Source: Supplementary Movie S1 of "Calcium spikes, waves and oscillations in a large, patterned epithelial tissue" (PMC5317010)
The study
The authors use a genetically encoded calcium sensor to film calcium in Drosophila epithelia, mainly the larval wing imaginal disc, and test how culture conditions, drugs and gene knockdowns affect it.

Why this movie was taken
It is the basic description of calcium signals in a dissected third-instar wing disc kept in culture (Schneider's medium, insulin and 5% fly extract). GCaMP5G is expressed ubiquitously (actin or tubulin driver; which one is not stated) and is brighter when cytoplasmic calcium is higher. Single grey-scale panel, LED-excited camera imaging, 20x air objective, 23 °C. Recording begins after the disc has already been in culture for some time. The printed clock (mm:ss) runs from 00:00 to 20:00, about 10 s per frame. No scale bar. The paper divides the disc into pouch, hinge, notum and an overlying peripodium, but nothing is labelled in the frames. The second piece of tissue at lower left is not identified.

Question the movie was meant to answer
How does calcium vary over space and time in the cultured wing disc?

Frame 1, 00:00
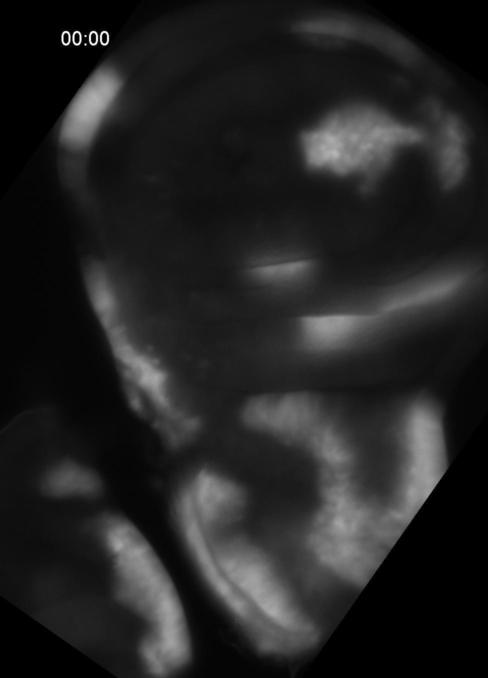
The wing disc is a larval epithelial sac that will form the adult wing and part of the thorax. Its columnar cells make up the pouch, folded hinge and notum, with the thin peripodium lying over them. As in other epithelia, the cells keep cytoplasmic calcium low by pumping it into the ER and out across the plasma membrane. In discs, other work shows that IP3 receptors can release ER calcium and that gap junctions let the signal pass between neighbours. The movie asks whether calcium in cultured tissue stays steady, flickers cell by cell, or travels through groups of cells.

At the start the disc is already active, but unevenly. Because GCaMP5G is expressed ubiquitously, the dim expanse of the probable pouch (the large rounded end) most likely reflects low calcium, while one compact, grainy patch within it and stretches of the margin are high. Calcium is also high along parts of the probable hinge folds and in broad bands of the presumptive notum; the neighbouring tissue has its own high patches. These domains span many adjoining cells, suggesting coordination, probably through gap junctions. Some sharp edges follow folds, where tissue depth and widefield blur also shape the signal, and peripodial signal cannot be separated. One frame cannot distinguish moving waves from sustained elevations.

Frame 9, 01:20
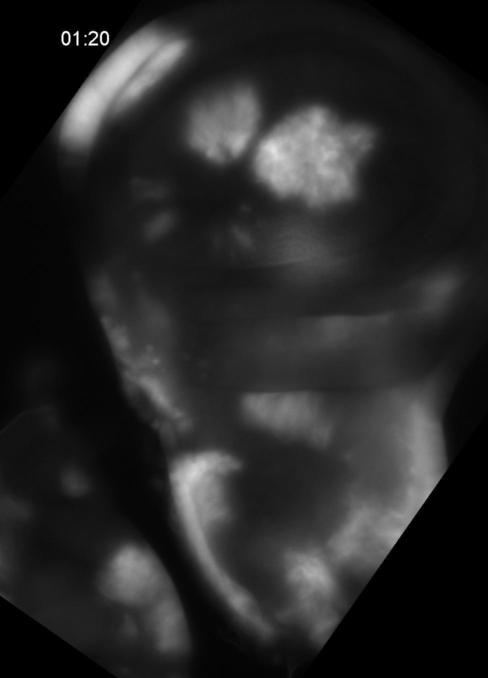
Calcium in the pouch is travelling and starting anew, which answers the question left open at the start. The first active patch loses its tail as cells nearer the margin fall back to low calcium, while its opposite edge recruits quiet cells deeper in the pouch; after about 00:50 it expands quickly. A second group begins as faint spots near 00:40 and spreads into a broad patch by 01:10, still separated from the first by low-calcium cells. It therefore probably started independently, although a link out of focus or through the peripodium is possible. More small clusters are appearing in the pouch by 01:20.

Spread over tens of seconds fits IP3 passing through gap junctions and triggering ER release cell by cell, with SERCA pumps then clearing calcium behind the front. The notum and hinge domains also shift or fade, whereas a stretch of the disc edge, separated from the pouch by a quiet groove, stays high and extends, so durations differ by region.

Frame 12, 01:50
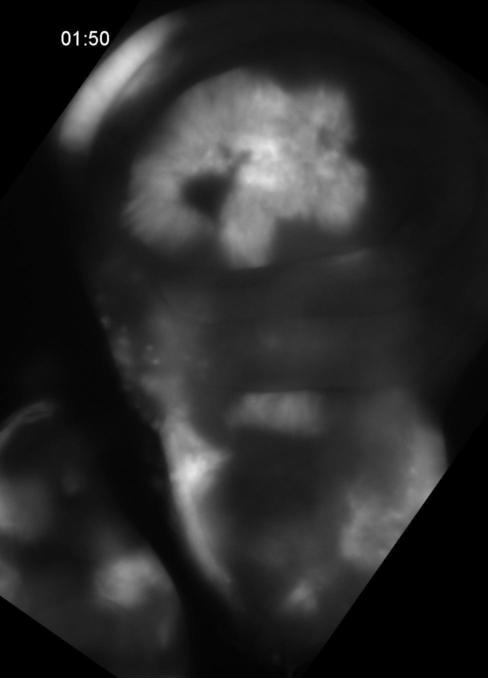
Separate calcium fronts in the pouch are merging into one active domain. The two large groups join by 01:30 as the quiet cells between them switch on. Meanwhile, the small clusters of 01:20 grow into patches that fuse with the main domain, one by 01:40 and the other by 01:50. Each focus recruits its neighbours, as expected if IP3 or calcium passes through gap junctions and triggers fresh ER release, so tissue activated from several sites fills faster than from one.

Cells at the first junction stay high after contact, so release still outpaces clearance there, though calcium is already falling at a small spot in the older group, among the cells that fired first. The fronts now nearly surround an island of low-calcium cells that is shrinking from its edges; its cells are probably unreached or slower to respond. One front ends sharply at a fold, perhaps a coupling boundary or just tissue leaving focus.

Elsewhere, a notum patch and the inner band at the disc edge fade, so calcium falls in some regions as it rises in the pouch.

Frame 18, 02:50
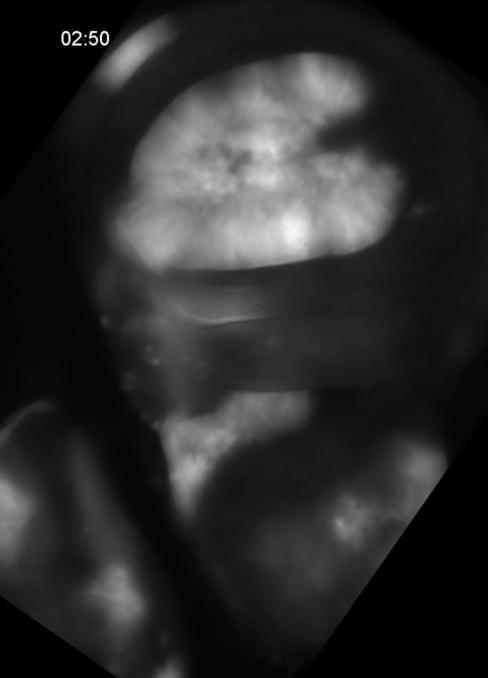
Calcium activity has filled most of the probable pouch and is now limited by its borders. The island of quiet cells is recruited from its edges by 02:10, so its cells were late rather than unresponsive. The gap beside the hinge fold closes by about 02:40, and calcium then climbs especially high where the fronts converged, perhaps from combined IP3 input. The wave halts along the fold while adjacent hinge cells stay low, which strengthens the case for a coupling or excitability boundary, although tissue depth still sharpens that edge. A separate hinge strip farther from the pouch rises and spreads along its fold.

Recovery overlaps recruitment: the falling spot in the older group opens into a notch that deepens while the flanking lobes advance, suggesting local clearance by SERCA and store depletion or IP3-receptor inactivation in the cells that fired first. A second, central dim spot did rise together with its neighbours and is dimmer at rest too, so it probably holds less sensor or in-focus tissue rather than silent cells.

In the notum, two active groups join by about 02:20 as one loses its tail. The long-lived disc-edge signal also retracts, so it was prolonged, not permanent.

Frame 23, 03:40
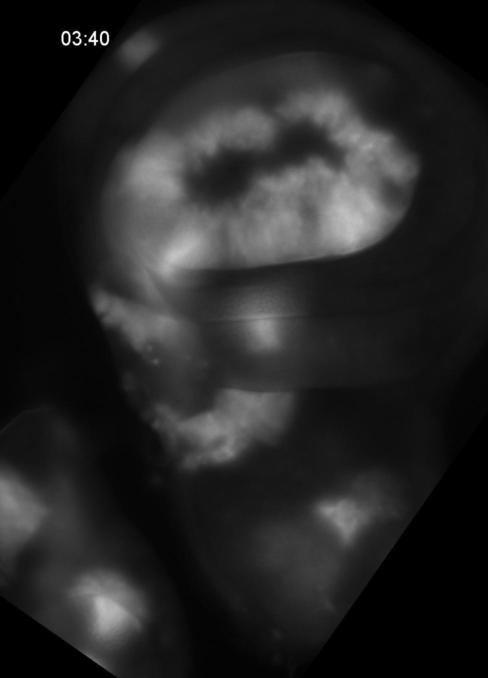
The pouch is now recovering from within while calcium still travels at its periphery, turning a filled domain into a ring. From 03:00 calcium falls at the dim central spot and in the cells around it, opening a quiet hole. The notch's flanking lobes meet on its outer side by about 03:30, enclosing it, and the two quiet areas join by 03:40. Cells along the outer pouch margin also return to low calcium, some of them as early as the central ones. The hole does not refill as active cells surround it, suggesting refractoriness, probably from IP3-receptor inactivation or depleted ER stores.

At one end of the pouch, activity extends outward, while a patch at the adjacent disc edge, probably hinge, appears around 03:10 and spreads. It may have been recruited around the fold or have started independently; most of the pouch–hinge fold still stops the wave. The inner hinge signal becomes more focal, and notum patches lose trailing cells, so recovery is regional.

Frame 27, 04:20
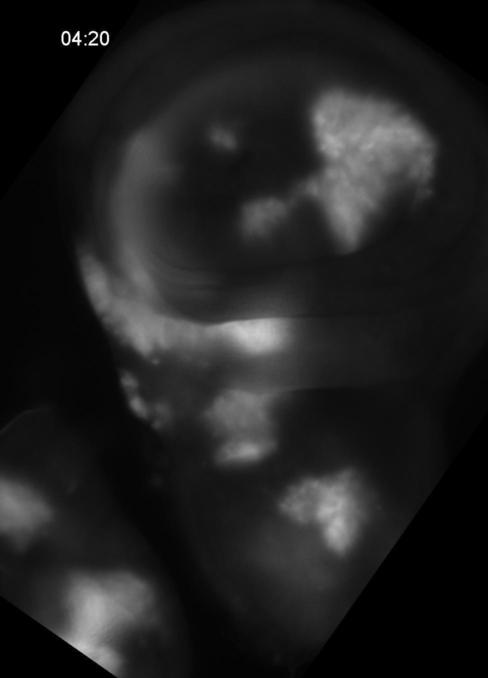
The pouch is recovering almost as widely as it was activated, with recovery starting at several sites. The central quiet area enlarges as the ring breaks up, while a second gap opens by 03:50 among active cells near the hinge fold and widens to meet the border. By 04:20 most pouch cells are low, leaving two shrinking islands and activity at both ends. The islands shrink from their edges without re-exciting the cells around them, consistent with refractoriness while SERCA and plasma-membrane pumps clear calcium.

The wave is leaving the pouch at its ends. At one end, the side of the ring moves outward into a blurred arc, probably tissue curving out of focus or peripodium. At the other, a large domain with a recovering inner side reaches the sharp pouch rim and begins to recruit cells just beyond it.

Calcium meanwhile continues in the hinge: the disc-edge patch spreads along the fold and meets the brightening inner focus by 04:10, forming one band. The strip between this band and the pouch falls low by about 04:00. In the notum, the patch near the hinge contracts while the farther one expands, so the regions remain out of step.

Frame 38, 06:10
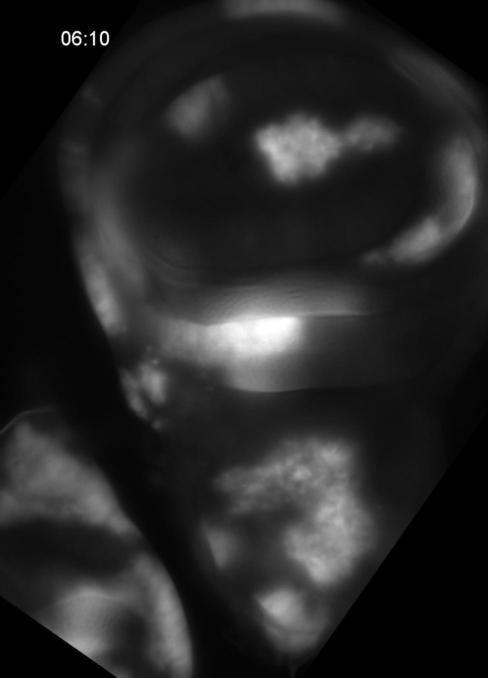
Pouch cells are becoming excitable again, so a second round of calcium begins before the first has left. The last islands fade by 05:00, and recovery cuts into the large domain from the fold side, bending it into a hook. Its outer arm travels just outside the pouch's sharp rim, probably in hinge tissue, and curls toward the hinge fold, so the wave has passed the pouch border at this end. Its inner edge advances into central cells that were quiet by 03:40, and the two arms separate by 05:50. Most of these cells had fired earlier and were quiet for roughly two to three minutes, an upper limit on refractoriness, probably set by IP3-receptor recovery or ER refilling.

A separate patch arises across the pouch around 05:50, almost exactly where an independent group began at 00:40–00:50. The same few cells may therefore be a recurrent IP3 source.

Calcium also rises from about 05:30 in the strip between hinge band and pouch, so the boundary I inferred there is not absolute, although out-of-focus tissue may contribute. The blurred arc at the other pouch end persists. In the notum, the patch near the hinge disappears while the farther one spreads into an arc and new foci start near the tip.

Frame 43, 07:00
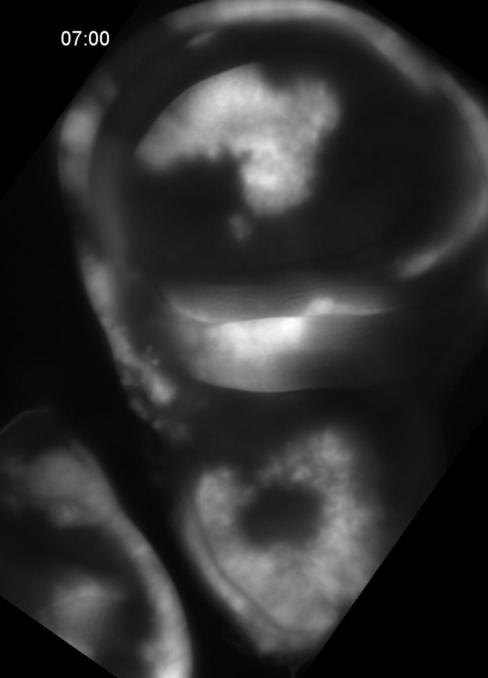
The second round of calcium is now building in the pouch from several sources, as the first did. The central group loses its tail by 06:30 but keeps recruiting cells ahead, while the newer patch widens along the pouch margin and stops sharply there, probably at a fold or coupling limit. The two merge by 06:40 and stay high where they meet. A small focus appears nearby around 06:40 and is still only a few cells wide at 07:00, so its source is probably weak or its neighbours not yet excitable.

In the notum, the arc and tip foci join within about 20 seconds into a ring. Its quiet centre becomes rounder but does not fill, unlike the pouch island of the first round; its cells may be refractory, though low IP3 could also explain this.

Around the pouch, the old hook's inner end retracts as a longer rim of the disc edge rises, perhaps peripodial or hinge cells. The hinge band stays high throughout, suggesting sustained release or entry there rather than a passing wave.

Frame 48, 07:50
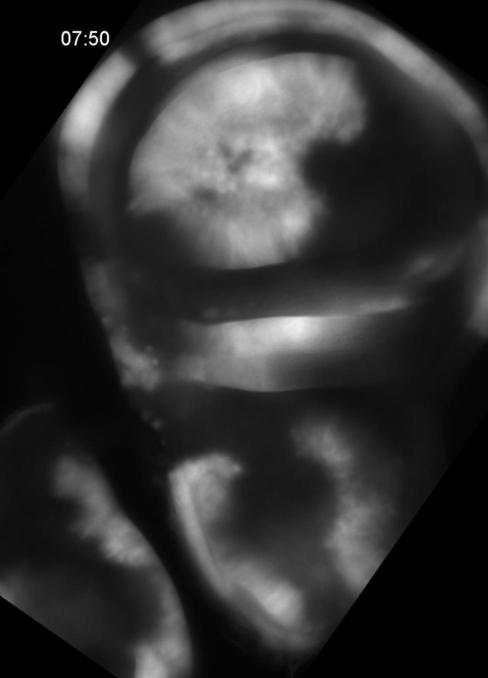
The second round of calcium is spreading one-sidedly through the pouch. The small focus joins the main domain by 07:10, so its neighbours were excitable after all, and the enlarged front reaches the hinge fold by about 07:30 and again stops there. Another weak focus arises in the quiet wedge around 07:20 and is absorbed by 07:40; the wedge largely fills by 07:50. The small central gaps do fire: their calcium signal climbs with that of the cells around them, and they look dim because they are dimmer at rest too, probably from less sensor or tissue out of focus. On the opposite flank, cells are recovering and a notch deepens, while the front advances mainly along the pouch margin; much of the pouch beyond may still be refractory.

In the notum, the quiet centre expands outward and the ring opens, first toward the hinge, then near the tip, leaving separate arcs. This favours recovery behind an outward wave over persistently low IP3 in the centre.

The strip between pouch and hinge band mostly falls while the band stays high, supporting separate control of the two.

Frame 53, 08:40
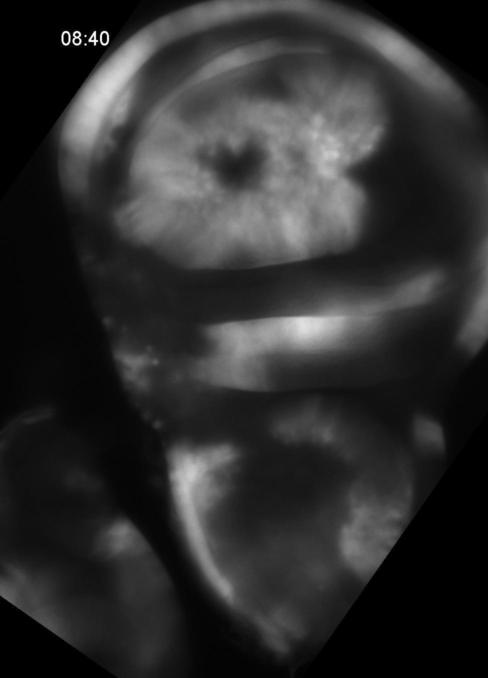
The second round of calcium in the pouch is now recovering from within while its edge still recruits cells. The wedge beside the hinge fold fills by about 08:20 and the fold still holds the front. On the flank with the notch, both lobes advance and nearly close it, and cells at its inner end become high by 08:40, so enough cells there have regained excitability.

Calcium in the centre holds until about 08:10, then falls within 20 to 30 seconds at the dim gaps and in the cells beside them, opening a quiet hole. Recovery in the first round also opened a central hole, though some margin cells recovered just as early then, so the centre is not uniquely quick to clear calcium or inactivate IP3 receptors. A second low area opens just inside the pouch margin, leaving a thin high rim.

In the notum, the tip recovers and the far arc shifts outward, as expected of a wave with a refractory wake, while one edge stays high. The hinge band persists but extends along its fold at one end and retracts at the other, so it is not static.

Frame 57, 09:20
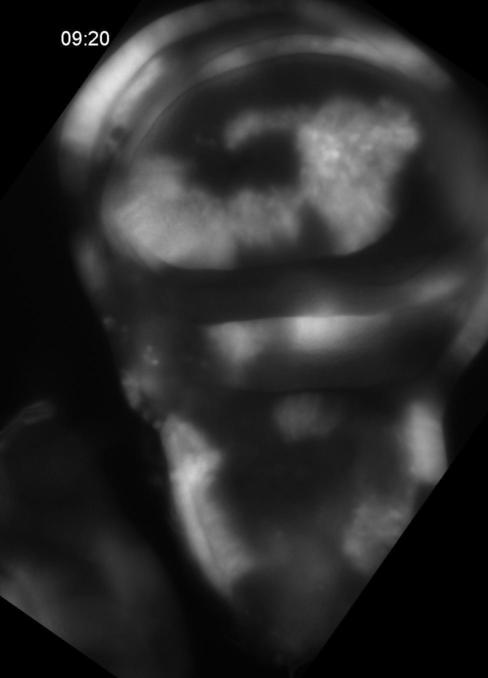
The pouch is now recovering faster than it recruits cells, and recovery again starts at several sites. The central quiet hole elongates and by 09:20 breaks through to the low zone inside the pouch margin, cutting the active ring. A second gap opens along the hinge fold from 08:50, with a wedge beside it. The front reached this fold by 07:30, so its cells probably stay high for about 80 to 90 seconds before SERCA and IP3-receptor inactivation prevail. Cells at the inner end of the old notch, which fired only recently, remain high; recovery thus partly follows firing order. Recruitment continues outside: the notch fills by about 09:10 and both end lobes creep outward, giving two travelling domains joined by a narrowing bridge.

In the notum, the persistently high edge broadens inward into quiet cells, so it may be seeding a new wave. A patch on the opposite edge near the hinge also grows, while the central patch shrinks. The hinge band resolves into two foci as calcium falls between them, so even prolonged activity there is locally regulated.

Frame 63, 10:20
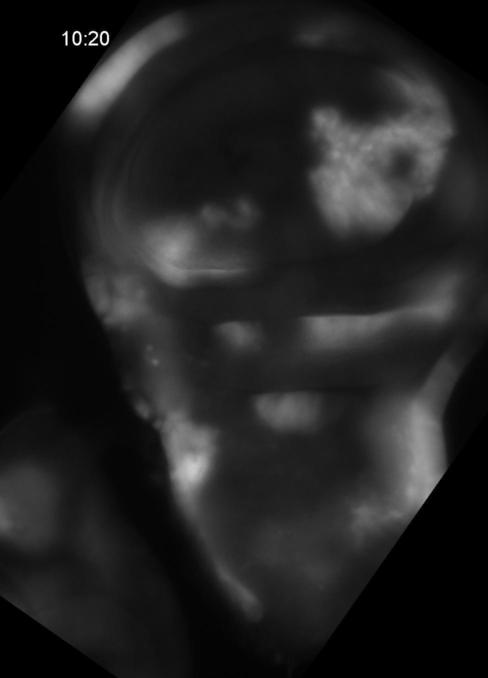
The second pouch round is ending as a split wave: one domain collapses while the other keeps travelling. The bridge between them breaks by about 09:40, and the central spur detaches and fades by 09:50. The domain on the old notch side then shrinks without re-exciting its quiet surroundings, consistent with refractoriness during calcium clearance; a thin high strip along the hinge fold stands out from 10:00. The other domain leaves the fold and spreads along and past the pouch rim, at the same end where the first wave left the pouch, but a quiet hole opens near its advancing side from 10:00. Those cells fired late, so recovery depends on local properties as well as firing order.

In the notum, the high edge thins to a rim reaching toward the tip, so my suggestion that it was seeding a new inward wave now looks wrong. The opposite edge spreads inward and toward the hinge, and the central patch re-expands. The two hinge foci separate; the larger extends along its fold, while a flank patch near the pouch grows.

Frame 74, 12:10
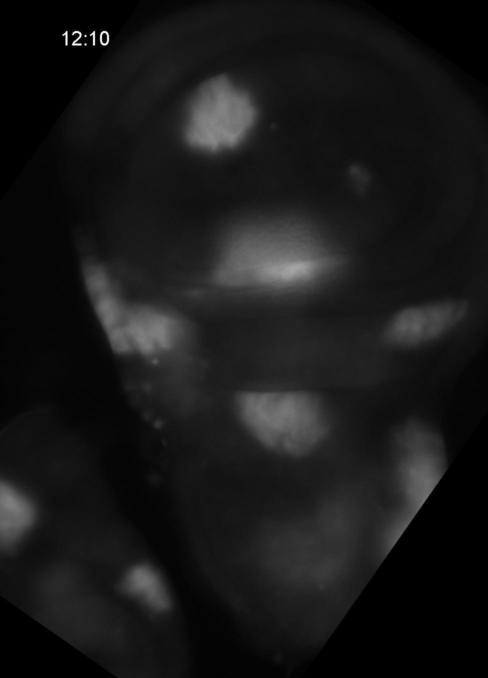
The second round of calcium in the pouch is dying out as a third begins on the opposite side. The late-firing hole opens toward the hinge fold by 10:40, leaving an arch that thins, splits by 11:30 and is almost gone at 12:10, so clearance now outpaces recruitment. A faint focus from 11:10–11:20 becomes two clusters by 11:50, then one compact patch. It lies almost exactly where groups began at about 00:50 and 05:50, so this looks like a fixed source firing about every five and a half minutes, perhaps cells with high PLC activity like the initiator cells proposed from disc modelling (PMC8601605).

Along the pouch–hinge fold, calcium travels lengthwise, cells ahead rising as those behind recover. The fold thus blocks crossing waves yet conducts its own. The grainless glow beside it probably comes from cells out of focus.

The inner hinge focus disappears and the larger one retracts outward, so the sustained hinge activity was finite, while the flank patch spreads inward. In the notum, one edge falls quiet by 11:20 and the opposite edge shrinks; the central patch grows away from its fold, which still bounds it.

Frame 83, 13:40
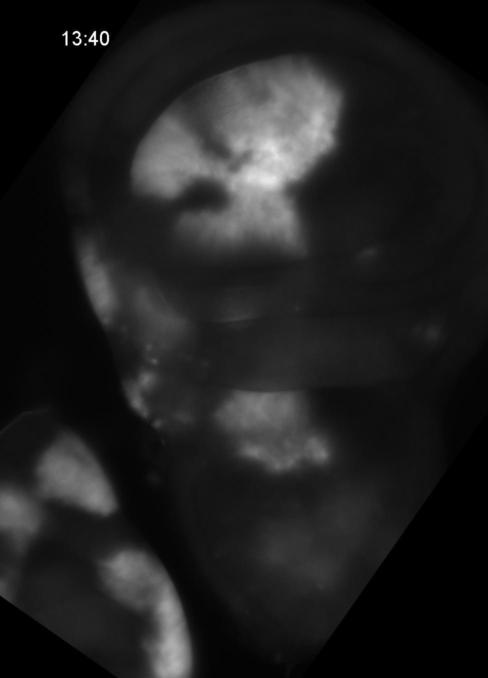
The third round of calcium is filling the pouch from two sources, while the hinge and notum mostly quieten. The compact patch reaches the pouch margin by 12:40 and stops sharply there, as in the second round, then advances inward. A second group rises beside the hinge fold at 12:40, within the earlier glow, as calcium along the fold fades. Fold cells may have triggered it through gap junctions, which would make the fold a leaky barrier; an independent IP3 source is also possible. The groups meet between 13:20 and 13:40, and calcium is again highest near the junction.

Recovery has already begun: a lane inside the first patch dims from about 13:10, and cells beside the fold fall by 13:40. The last remnant of the second-round arch vanished by 12:20 without re-exciting the cells around it, as expected if they were still refractory.

The flank signals shrink and the notum edge falls quiet by 13:00, but the central notum patch advances from its fold, its leading rim staying high. The neighbouring tissue starts its own new focus at 13:00.

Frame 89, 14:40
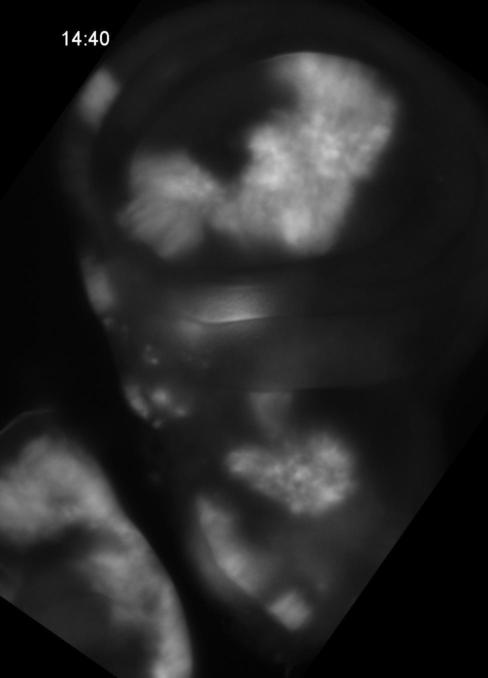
Third-round calcium is now crossing the pouch as a travelling band, with recovery following from the margin where it first arrived. The margin was reached by 12:40 and its cells are low by about 14:00, an active time close to the 80 seconds or so seen in round two. Ahead, the front recruits quiet cells, while a small enclosed gap between the merged groups fills by 14:10, so its cells were simply late. Cells near the junction remain highest. By 14:40 recovery from both sides has pinched the domain to a narrow bridge.

The front still halts before the hinge, where calcium spreads lengthwise along a fold from 14:00, again suggesting separate conduction. A disc-edge patch starts at 14:20, after the nearby pouch has recovered, so it probably has its own source.

The central notum patch sheds its trailing cells and moves off its fold. New notum foci start at one edge and near the tip, where foci also arose in the earlier round, hinting at recurrent IP3 sources.

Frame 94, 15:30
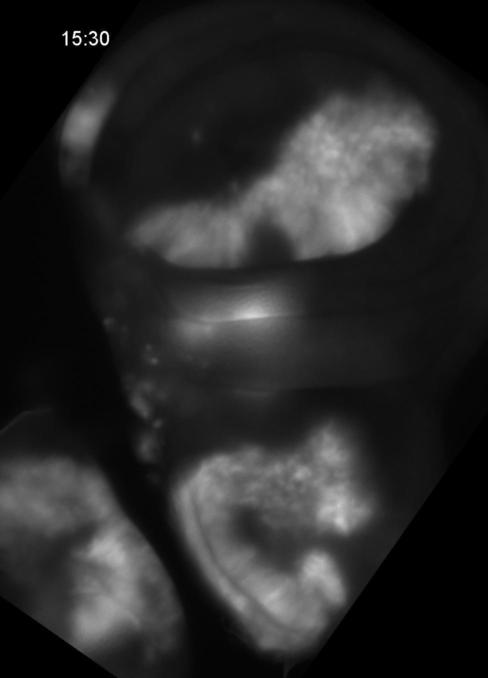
Third-round calcium in the pouch is still travelling, and the bridge that had looked close to breaking has been rebuilt. Recovering cells leave the bridge's outer side, but it gains cells on the side facing the hinge fold, turning into a broad band by 15:10; my reading of it as recovery pinching from both sides was therefore incomplete. Both groups reach the fold and narrow the quiet notch between them. Some of this tissue had fallen low by 13:40, so its cells may be firing again after about 90 seconds, near the short end of the refractory period.

At the far front, a small focus appears ahead at 14:50 and is absorbed by 15:00, another case of a weak source outrunning the main wave. Outer-margin cells behind the front recover.

In the notum, the edge and tip foci fuse by 14:50, then meet the central patch by 15:10 to form an open ring, much like the one at 07:00. The recurring pattern suggests that local IP3 sources and coupling shape it. Calcium also travels along the hinge fold and disc edge.

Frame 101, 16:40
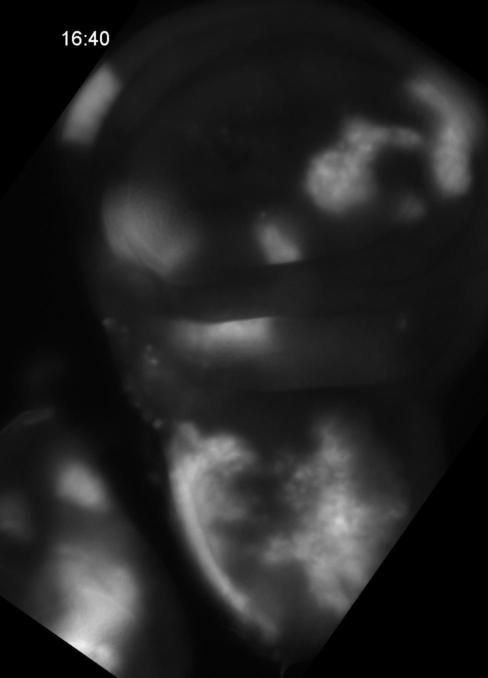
Third-round calcium in the pouch is now breaking up as recovery overtakes recruitment, though separate fronts keep moving. A second low spot opens beside the notch at the hinge fold at 15:40, and the two merge and cut the band in two by 16:00. The notch's own cells then become high by 16:20, recruited from one flank as cells on the other recover. They were therefore late rather than unable to fire, and the quiet gap itself shifts along the fold.

Most cells beside the fold fall quiet by 16:30. A hole within the large domain deepens until its outer arm detaches and travels just outside the pouch rim. The first and second waves passed the rim at the same end, so coupling probably continues there. At the opposite end, a blurred signal moves outward, probably into tissue curving out of focus.

In the notum, the ring closes by 15:50 and its centre shrinks by 16:00, unlike the unfilled ring at 07:00, so the pattern recurs only loosely. Central and tip cells then recover, leaving an edge band and a broad domain opposite. The hinge-fold strip stays high.

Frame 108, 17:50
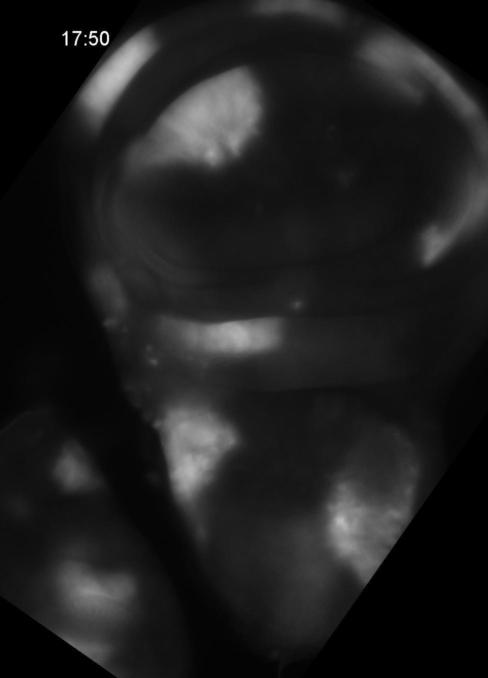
The pouch is starting a fourth round of calcium as the third dies out. A few cells near the pouch margin brighten faintly at 16:50, well apart from the other active cells and almost exactly where groups began at about 00:50, 05:50 and 11:20. They recruit neighbours into a compact patch by 17:20, which meets the margin by 17:30 and then spreads inward and along it. A repeated, isolated start at one place fits a local pacemaker, probably recurrent IP3 production. The patch's origin is still high at 17:50, so recruitment is running ahead of clearance, and its ragged inner edge suggests that neighbouring cells respond at slightly different times.

Elsewhere, the group beside the hinge fold falls quiet by about 17:20, and the large domain shrinks to a small cluster, then disappears, without re-exciting its surroundings. Only its outer arm persists, curling outside the pouch rim toward the hinge.

At the disc edge, a patch slides past the new pouch focus across a quiet strip, again suggesting separate conduction. The notum's centre and tip recover, confining activity to opposite flanks, while the hinge strip remains high.

